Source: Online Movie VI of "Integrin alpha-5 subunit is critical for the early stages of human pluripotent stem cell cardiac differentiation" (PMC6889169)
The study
The authors differentiate human embryonic stem cells (HES3 NKX2-5eGFP/w) into cardiomyocytes as a monolayer. They use doxycycline-inducible CRISPR interference (dCas9-KRAB plus a guide RNA near the integrin alpha-5 gene start site) to lower alpha-5 expression, and test what this subunit does in differentiation.

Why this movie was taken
It is the dox-treated half of a pair; the other movie is the control. A title card reads "Analysis of cardiac contraction, Cardiac differentiation: Day 15, Dox incubation: Day 0-3 (60 fps)". After it comes a single greyscale view, apparently transmitted light, of the cell monolayer at day 15; no fluorescent marker is shown. Movies were recorded at 60 fps with a high-speed camera fixed on the microscope, for motion analysis with the MuscleMotion software. Many frames in the file are duplicates, so real time per frame is uncertain. No scale bar or clock is visible in the frames supplied.

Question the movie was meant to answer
Does the day-15 monolayer move after dox treatment on days 0-3, and if so where, how strongly and how regularly?

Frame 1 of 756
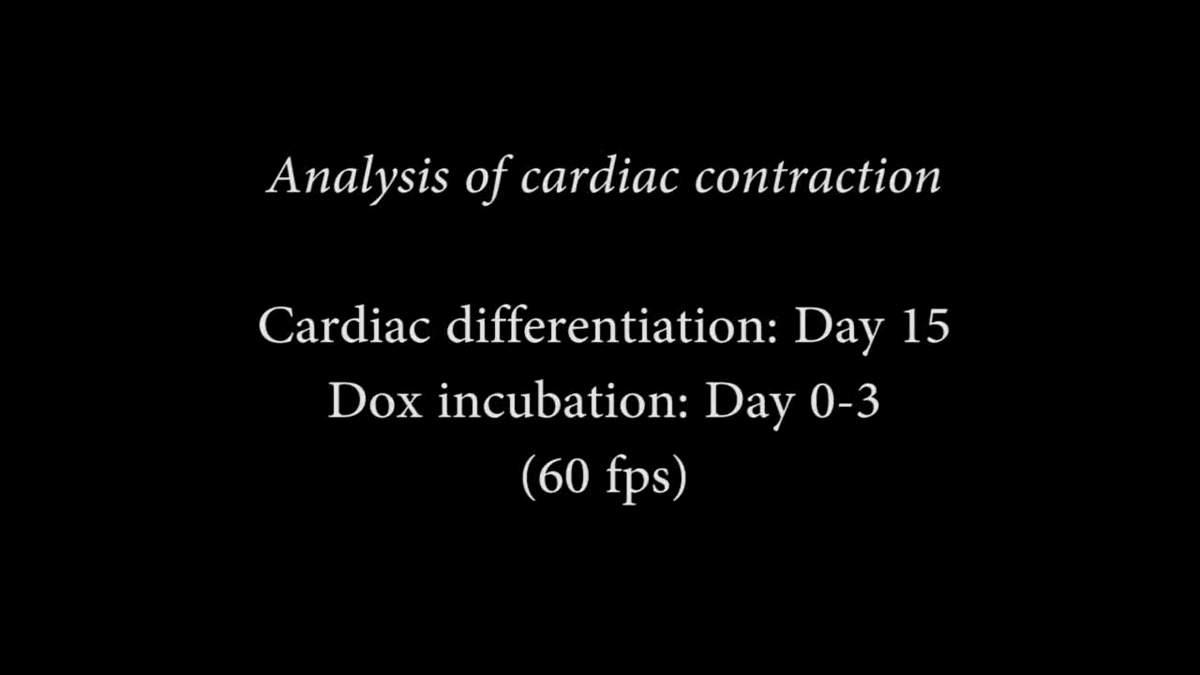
The system is a sheet of human embryonic stem cells that has been driven toward heart muscle for 15 days. In such cultures, pluripotent cells generally pass through a mesoderm stage in the first few days, then become cardiac progenitors and finally cardiomyocytes that beat on their own. In each beat, an action potential opens calcium channels, the calcium entering triggers further release from the sarcoplasmic reticulum, and the sarcomeres shorten. Gap junctions carry the excitation from cell to cell, while cadherin junctions and integrins transmit the force to neighbours and matrix.

Integrin alpha-5 pairs with beta-1 to form the main fibronectin receptor, which links matrix to actin and to adhesion signalling. Here dox induces dCas9-KRAB to repress its gene on days 0-3 only, as the title card states. That window should cover mesoderm formation, long before any sarcomeres exist, so a day-15 change would most likely reflect altered early fate, survival or tissue organisation rather than acute loss of adhesion during beating, provided expression recovered after washout.

No cells are visible yet, so the monolayer's state is unknown. Motion will report contraction, but stillness alone would not distinguish absent cardiomyocytes from quiescent or uncoupled ones.

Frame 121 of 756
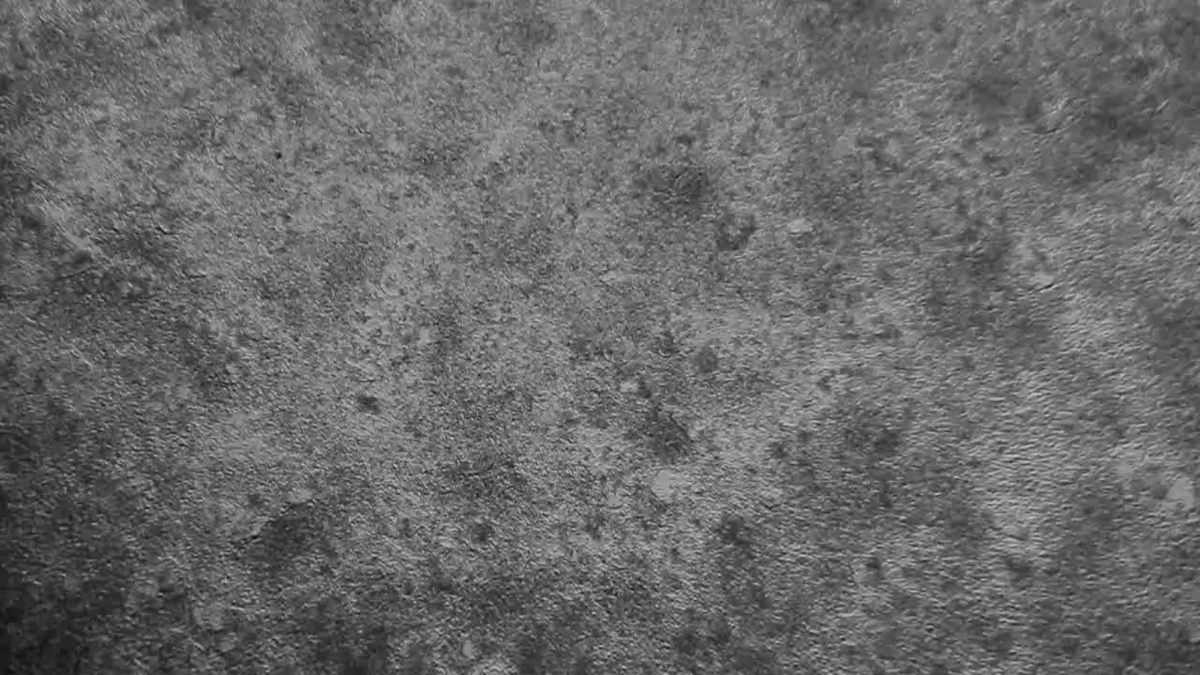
The dox-treated culture has survived to day 15 as a dense, continuous cell sheet: cells cover the whole view and no large bare area is obvious. Lowering alpha-5 during days 0-3 therefore did not leave this region stripped of cells, so gross loss of attachment is an unlikely explanation for any weak beating here. Early losses could still have been refilled by proliferation, or other matrix receptors, such as alpha-6 or alpha-V integrins, could have held the cells down.

The sheet is uneven, with scattered darker patches that are probably thicker, piled-up cells, and small rounded bodies that may be dead or loosely attached cells. Transmitted-light contrast shows thickness and refraction, not identity, so cardiomyocytes cannot be told from fibroblast-like or other non-cardiac cells, and sarcomeres are not resolved. This is the first view of the tissue, so contraction cannot yet be judged; it gives only a reference position for later displacement.

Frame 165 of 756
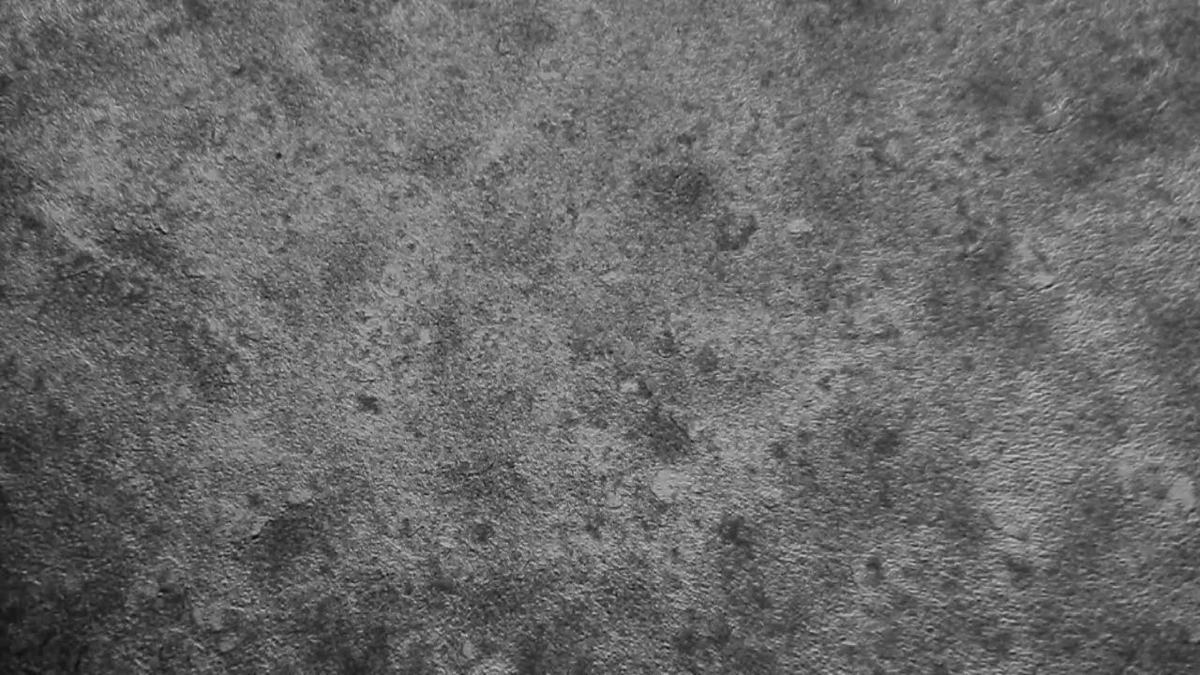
The dox-treated sheet is beating: over these 44 frames the cells complete about one cycle of shortening and relaxation, so functional cardiomyocytes formed in this region despite dox on days 0-3. Each small area is pulled a little way and then comes most of the way back to where it was. The excursion is tiny, typically about 0.04% of the width of the view and near 0.1% where it is largest, so the cells look still when single frames are compared by eye.

One cycle in 44 frames would be about 0.7 seconds, or roughly 80 beats per minute, if each frame is a sixtieth of a second; duplicated frames could make the true rate faster. In human stem-cell-derived cardiomyocytes that contract spontaneously, such movement generally follows action potentials and calcium release, though neither is recorded here. One cycle cannot yet show a rhythm. The small excursion may mean few contracting cells, weak shortening, or non-contractile neighbours that hold the sheet in place.

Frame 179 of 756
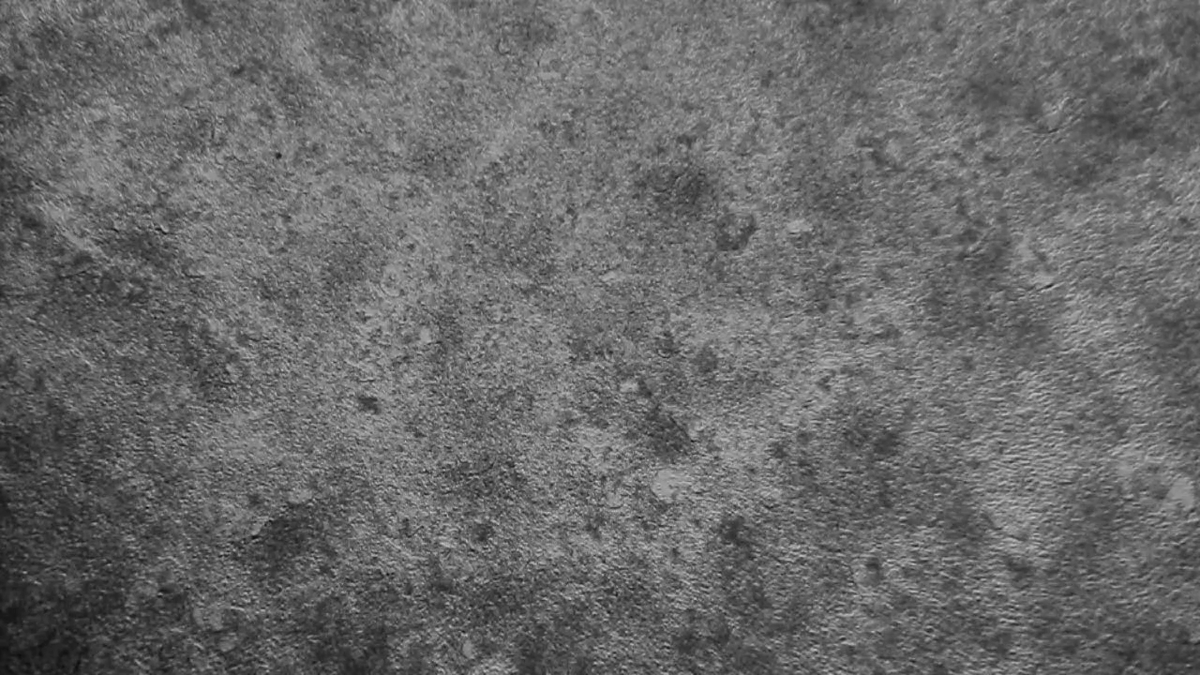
The sheet moves on into its next beat, with cells displaced by roughly half of their full excursion over these 14 frames. They do not move as one: some areas are drawn one way while others slide back, so parts of the sheet shorten as neighbouring parts lengthen.

At 60 frames per second this interval would last about a quarter of a second, close to a third of the cycle. That suits the shortening of human stem-cell-derived cardiomyocytes, which usually takes one to a few tenths of a second. Because the sheet is attached all round, a group that shortens must stretch its neighbours, and some of the opposing movement is probably this passive stretch carried through cell junctions and matrix. Excitation that reaches different areas at different times would look similar, and transmitted light alone cannot separate the two.

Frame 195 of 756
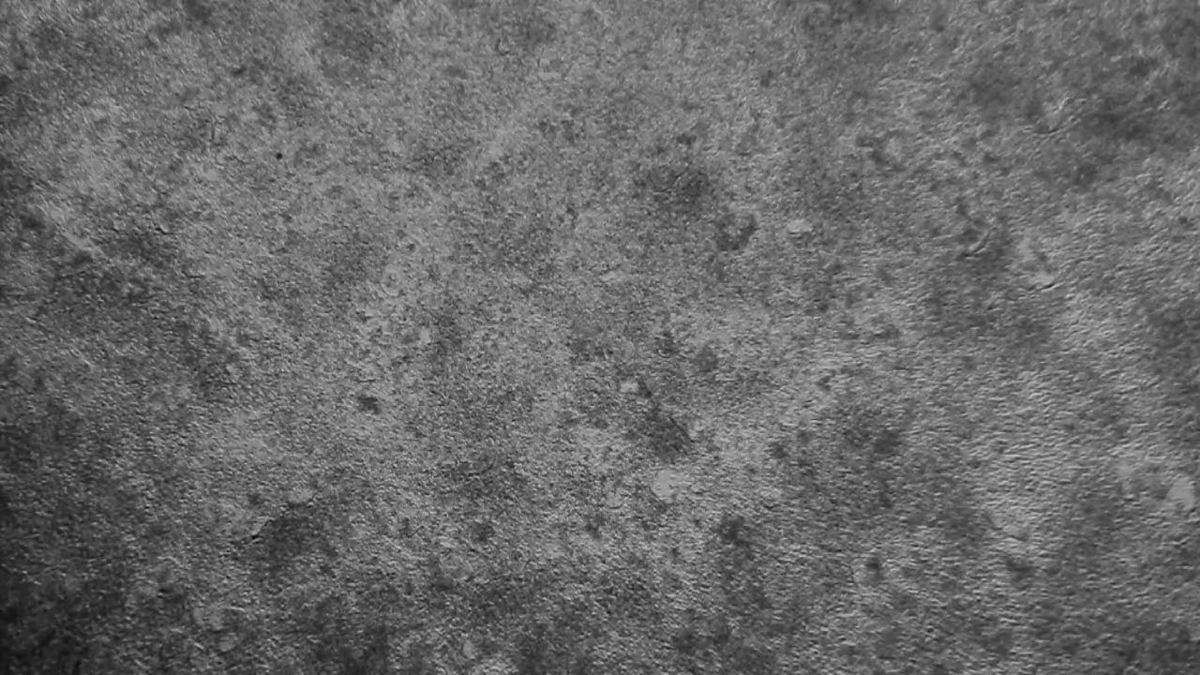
The beat continues without the whole sheet ever coming to rest: in these 16 frames, areas that had been pulled are released while others are still being drawn in. Cells again shift by about half of their full excursion, and the movement has direction, so it is tissue motion and not only the sharpening of texture by compression.

The sheet has now passed through about one and two-thirds cycles since it appeared. A monolayer in which every cell shortened together would show a shared diastolic pause, but here some part of the field is always moving. The timing of shortening is therefore spread across the sheet. Slow or winding spread of excitation would do this, as would several active groups pulling in turn on passive tissue between them. Neither cause can be seen directly.

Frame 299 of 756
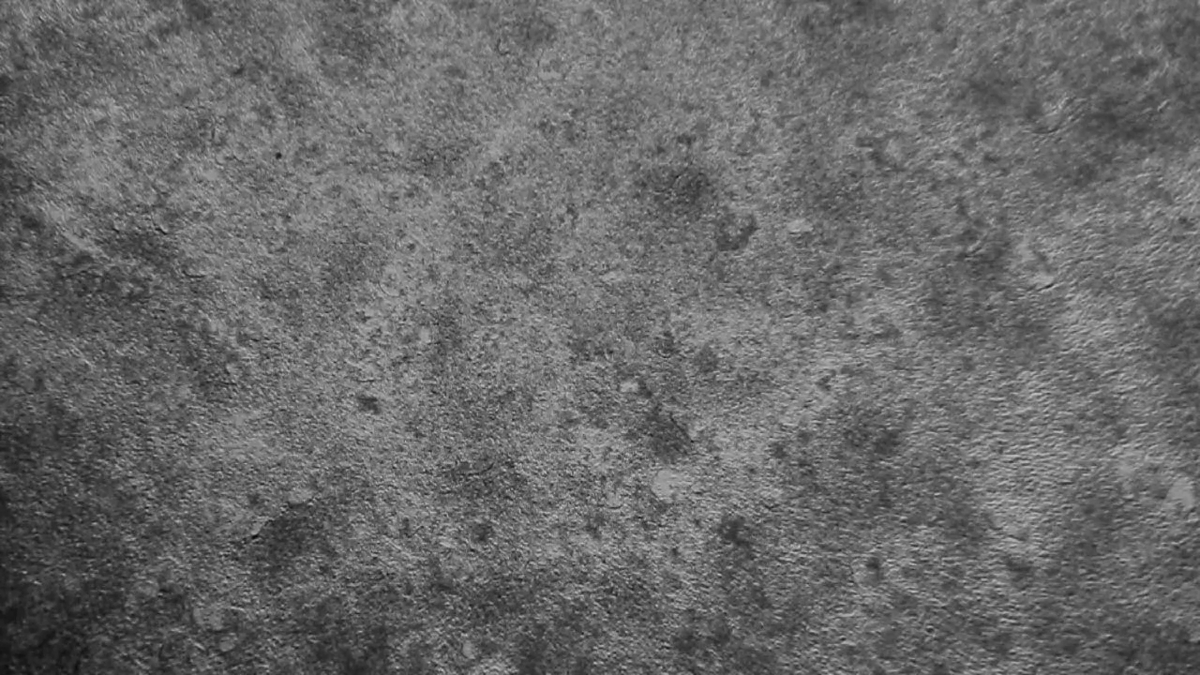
The dox-treated sheet keeps a steady beat: it goes through nearly two and a half further cycles in this interval, each about 44 frames long, with little change in size. Single areas are pulled and released once per cycle, while the sheet shows no net shortening, tearing or loss of cells once a cycle is complete.

Such even spacing points to a stable source of excitation. In other cultures, immature human cardiomyocytes fire spontaneously through pacemaker currents and calcium cycling, and gap junctions pass the impulse on; a wave circulating in the sheet could also keep regular time. Because widely separated areas share this period, they are probably electrically coupled, although their shortening occurs at different moments. The regularity makes occasional twitching or random cell movement an unlikely explanation. It does not make the beat strong: the excursion stays far smaller than a cell-sized displacement would be.

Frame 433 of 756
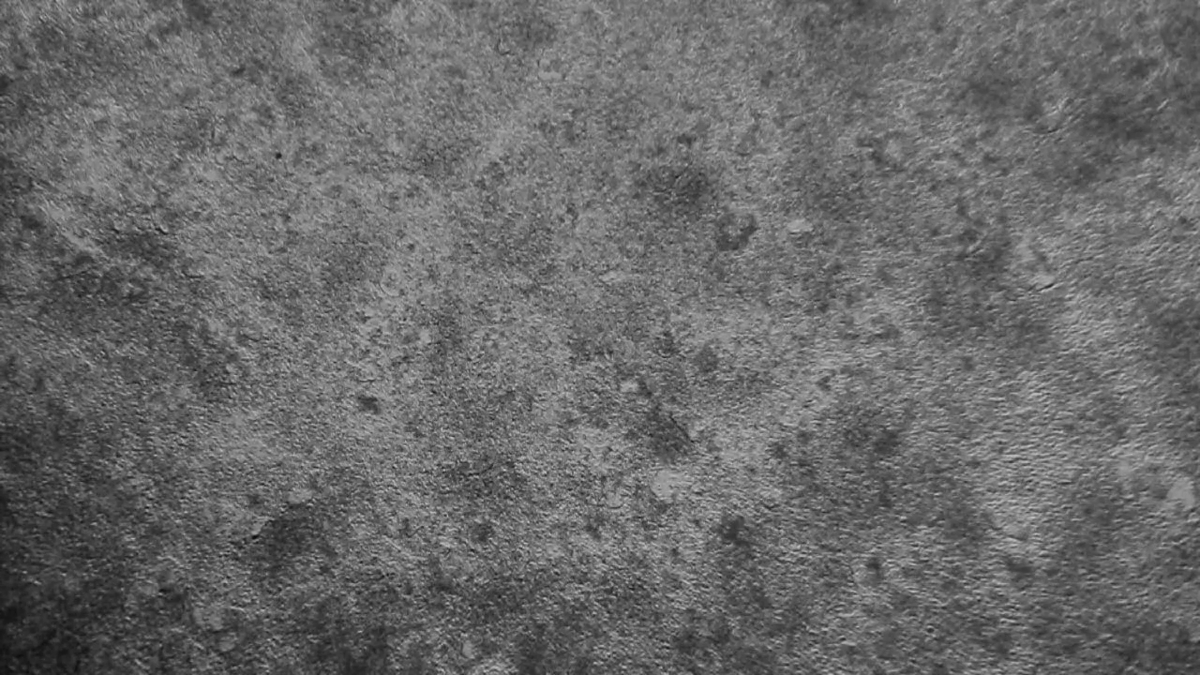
The sheet beats about three more times in this interval, still at about 44 frames per cycle and with the same small excursion. Each cycle returns cells close to their earlier places, so the small dark bodies, pale rounded cells and thicker patches show almost no lasting change of spacing.

About seven cycles have now passed since the sheet appeared, roughly five seconds if playback is real-time. Steady size from beat to beat suggests that calcium release and refilling of the sarcoplasmic reticulum are keeping pace, since failing refilling or alternating excitation would usually give large and small beats in turn. This is an inference from movement, as calcium is not imaged. The faint excursion is therefore a steady property of this tissue and not a culture running down during filming.

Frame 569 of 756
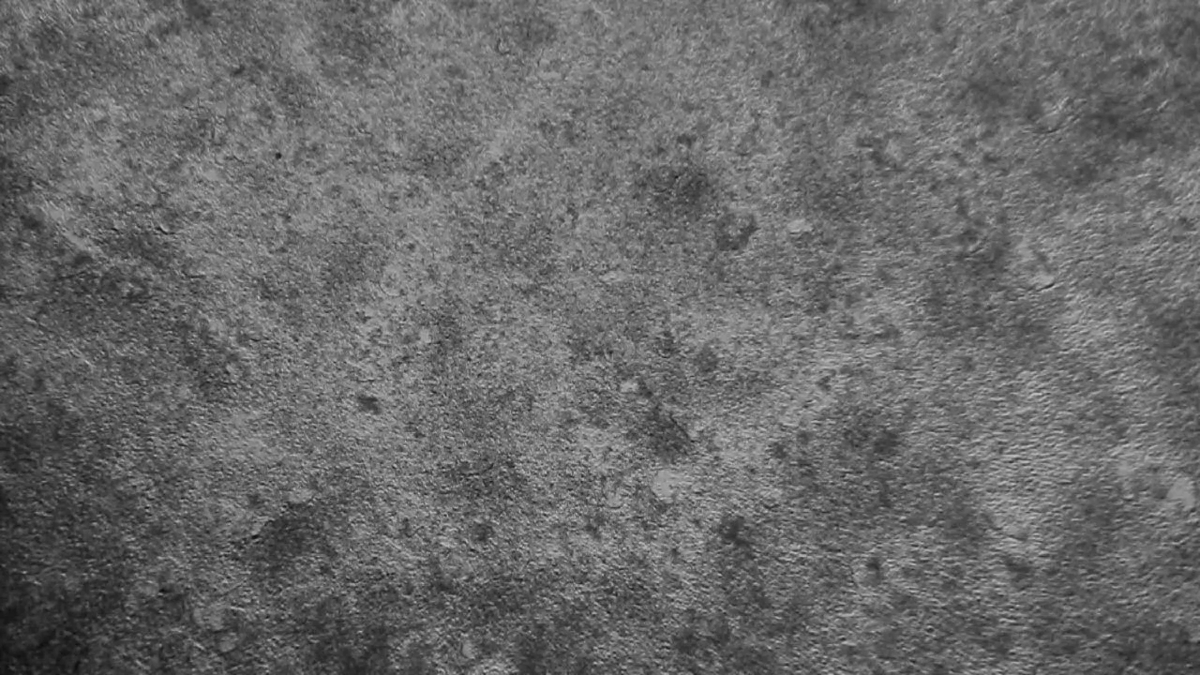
The dox-treated sheet continues its regular, low-amplitude beat, adding about three cycles at the same period. The order in which areas shorten stays the same from cycle to cycle, so the pattern is a stable feature of the tissue and not a chance overlap of independent groups.

Cells keep the same resting arrangement once each cycle is complete, which shows that the contractions are elastic and reversible and that the sheet stays anchored. A repeated sequence could come from a fixed pacemaker area, from a wave travelling around a closed path, or from the same passive regions being stretched in every beat. In human stem-cell-derived cardiomyocyte sheets, the sequence of contraction need not follow the sequence of excitation (PMC7511828), so the origin of the impulse cannot be read from this motion. Calcium or voltage imaging would find it.

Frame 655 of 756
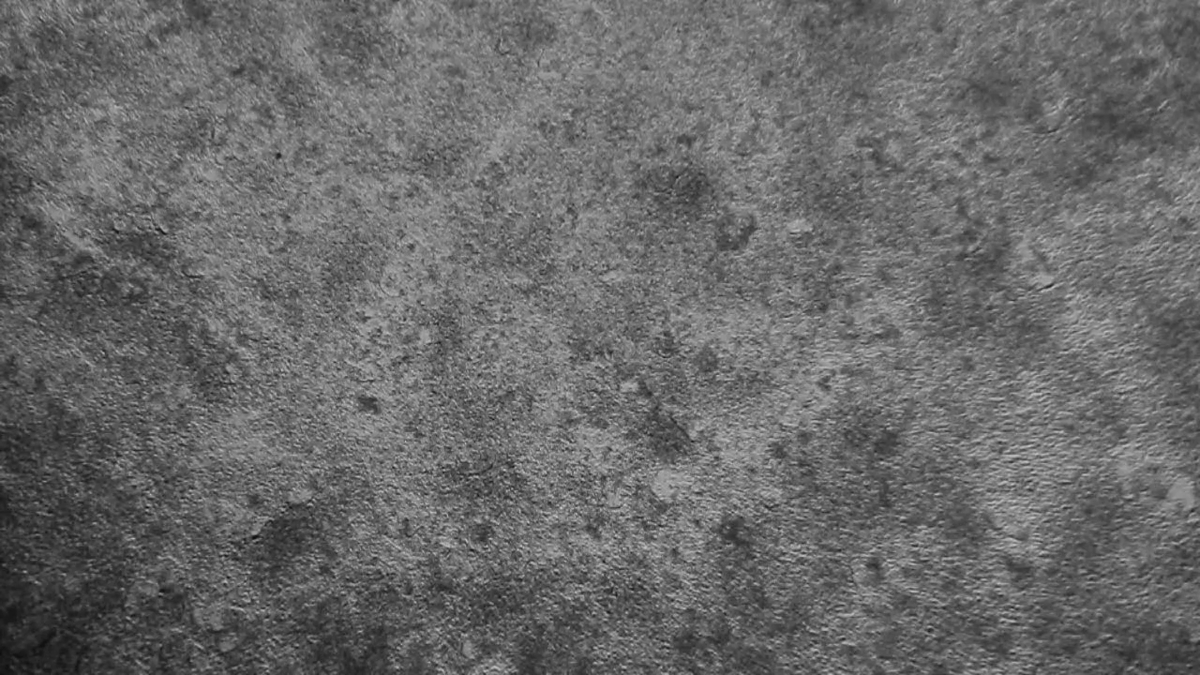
The sheet completes nearly two more beats, and most of it takes part, though unequally. Cells on the side with the ridged texture move most, while the darkest corner of the sheet moves least, about a sixth as far as the most active area; that corner may hold fewer contractile cells, be better anchored, or simply be too poorly contrasted to follow well.

The thicker patches move about as much as the flatter cells between them. If they are piled-up cells, they are neither the evident source of the beat nor stiff islands within it; they may contract themselves or be carried by their neighbours. About twelve cycles have now passed. Early dox treatment clearly did not prevent a contractile tissue from forming here, but this movie alone cannot say whether it reduced the number of cardiomyocytes or their force.

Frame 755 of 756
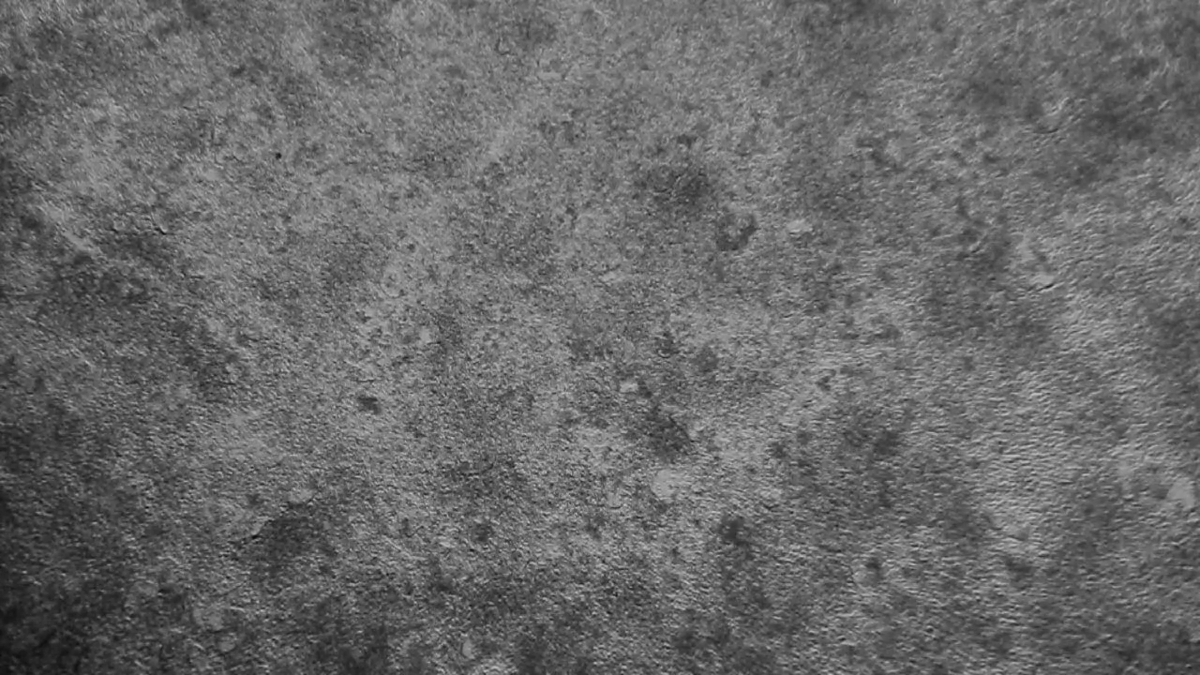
The dox-treated sheet is still beating as the movie ends, having gone through a little over two more cycles. In all it completes about fourteen cycles in roughly 10.5 seconds if playback is real-time, near 80 per minute, with almost constant spacing and size. Frame 755 falls part-way through a cycle, so some cells are still displaced.

The system therefore has working excitation, contraction and coupling at day 15, but delivers little movement. The matching control sheet moves about ten times as far across its view and slightly faster, so contraction looks weaker after early dox. That comparison rests on one field each, and a different magnification or focus would alter it. Fewer cardiomyocytes, weaker shortening in each, or more non-contractile tissue between them would all fit. Troponin T staining, calcium imaging and force measurements could separate these explanations.

